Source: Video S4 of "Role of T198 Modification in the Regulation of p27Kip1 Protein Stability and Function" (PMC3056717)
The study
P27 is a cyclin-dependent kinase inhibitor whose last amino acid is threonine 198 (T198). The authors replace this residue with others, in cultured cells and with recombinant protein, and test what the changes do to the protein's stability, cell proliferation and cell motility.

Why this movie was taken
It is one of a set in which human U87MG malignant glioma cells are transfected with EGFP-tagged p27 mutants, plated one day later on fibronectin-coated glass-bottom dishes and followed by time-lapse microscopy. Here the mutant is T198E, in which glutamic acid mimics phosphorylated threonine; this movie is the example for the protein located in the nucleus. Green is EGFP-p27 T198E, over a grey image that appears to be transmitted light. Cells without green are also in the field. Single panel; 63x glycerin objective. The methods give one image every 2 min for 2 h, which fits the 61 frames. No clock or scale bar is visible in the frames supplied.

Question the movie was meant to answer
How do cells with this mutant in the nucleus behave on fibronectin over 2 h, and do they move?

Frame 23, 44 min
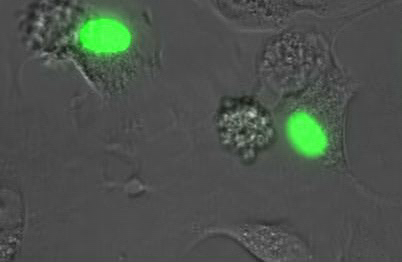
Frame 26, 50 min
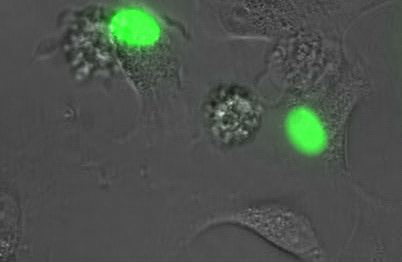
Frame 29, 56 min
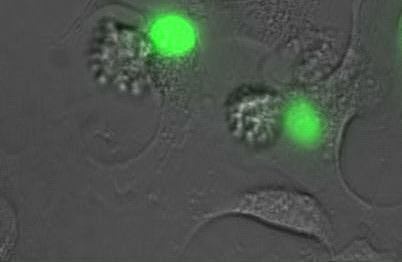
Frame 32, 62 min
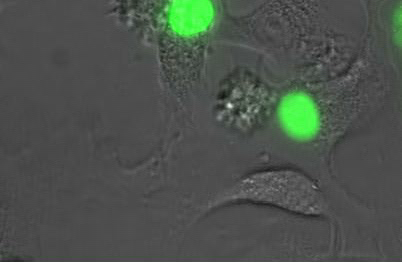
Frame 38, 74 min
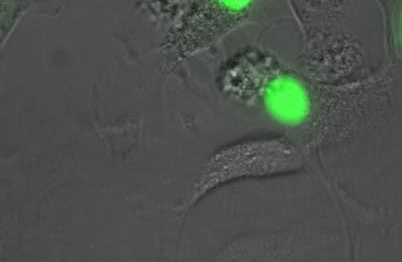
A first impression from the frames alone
A tethered sheet far from the cell body shrinks, then spreads and ruffles again. At 60 to 64 min the remnant is a small folded arc. By 68 min it is a broad sheet, and at 72 min it has sharp corners, concave sides and a raised fold, with only a strand visibly linking it to the body. A passive retraction remnant should shrink or stay put. Re-spreading implies local actin assembly and adhesion, much like a cytoplast on a leash, possibly competing with the front and contributing to later reversals. Alternatively it is the edge of a lamella too thin to see.

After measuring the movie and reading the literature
Trailing sheet probably gathers rather than regrows
In one migrating glioma cell a thin trailing sheet seems to shrink and then spread again, but faint outer edges show it was already wide, so it was more likely gathering into a more visible shape with some ruffling than regrowing.

The test that would decide this, a membrane or actin label in this cell, cannot be run, and there is 1 event in 1 cell. I therefore claim only what the outlines show.

The reader saw a small arc at 60-64 min behind the travelling cell, a broad sheet at 68 min and a sharp-cornered, ruffled sheet at 72 min. These appearances are real. With contrast stretched, however, the arc is the upper edge of a larger faint structure. An outer line and ruffle lie about 40 px below it at 56-58 min, and faint lower and left boundaries remain at 62-66 min. Between 66 and 72 min the lower boundary retracts, from y about 185-200 to 158, while the sheet becomes easier to see.

One measurement goes against me. With fixed thresholds and an unclipped lower side, the fluctuating area dips at frame 32 and recovers by frame 35, by 36% or 64% depending on threshold, to slightly above its value at frame 29. My earlier clipped measure had looked flat. Fluctuation reports movement, so quiet membrane and absent membrane score alike; the dip does not prove collapse, and its recovery does not prove spreading. The upper edge also advances and folds appear above it at 70-72 min, so some active ruffling is likely. Focus is steady over frames 32-36, which makes refocusing alone unlikely.

I infer that a thin trailing lamella gathers and thickens, about 65%, with active re-spreading of a tethered sheet at about 20%. By 80-86 min a web is openly continuous with the body. Whether only a strand joined them earlier is unsettled: the gap above the arc was nearly quiet at 62-66 min. Competition with the front is untested.

No clear collapse and active re-spreading was found in 5 other movies, three of them seen only as sparse sheets. Tethered remnants are present in S1, S2 and S5, so they are not special to nuclear T198E. In S5 a faint labelled remnant brightens and seems to enlarge at frames 40-41, apparently by inflow from a neighbouring blob, and then rounds up. This shows how apparent growth can arise without local spreading, though it is another condition. In S1 a strand-linked tip ruffles without net gain.

The paper reports paths, speeds and protrusions, not trailing sheets. The nearest paper opened, PMC5206284, recounts lamellipodial fragments that crawl without a cell body. Little remains as new: mainly a visibility effect around ordinary lamella dynamics, scored low.

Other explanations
1. Active re-spreading of a sheet joined only by a strand (about 20%). For: activity area recovery, upper-edge advance, new folds. Against: wide faint outline before the growth, lower edge retracting, recovery only to about the level of 54-56 min.
2. New lamella from the cell body, or inflow along the strand, filling an existing remnant (about 10%). For: continuity with the body at 80 min; S5 inflow case. Against: edges at 64-72 min form a series with earlier ones.
3. Refocusing alone (about 5%). For: focus changes at frames 29 and 40. Against: focus steady over frames 32-36 and coherent edge displacement.
Competition with the front and contribution to reversals: untested; n = 1.

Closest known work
PMC5206284 (opened passages), nearest: recounts that keratocyte lamellipodial fragments without a cell body can stay round or crawl. Same: lamella active without the body. Differs: detached, drug-made fish fragments; here still attached and re-spreading unproven.
PMC5436877 (opened passages): melanoma cells on fibronectin-coated topography with two lamellipodia competing in antiphase. Same: competing-lamella idea. Differs: repeated oscillation; here one event.
PMC12341899 (title and opening only): enucleated cells move. Differs: separated cells.
Left as new: at most one unlabelled example of a trailing, tethered sheet that ruffles.

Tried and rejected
Clipped area measure with per-frame thresholds: replaced by a check, which is less favourable to my reading. Texture box and lowest active row: saturated. Neighbour tracking for drift: the lower cell moves up 3-7 px per frame, the dim round cell hardly; the blebbing cell tracks poorly (scores 0.23-0.52). S1 tip area: display or gain jump near frame 155; afterwards 744 (frame 156), 783 (180), 474 (204) px, no net gain. S5 strand-linked remnant: 412 px (frame 32) to 249 px (frame 50); later frames are near the body and not used. Another S5 remnant rises from 377 to 504 px at frames 58-60, not followed up. Literature searches gave no direct match.

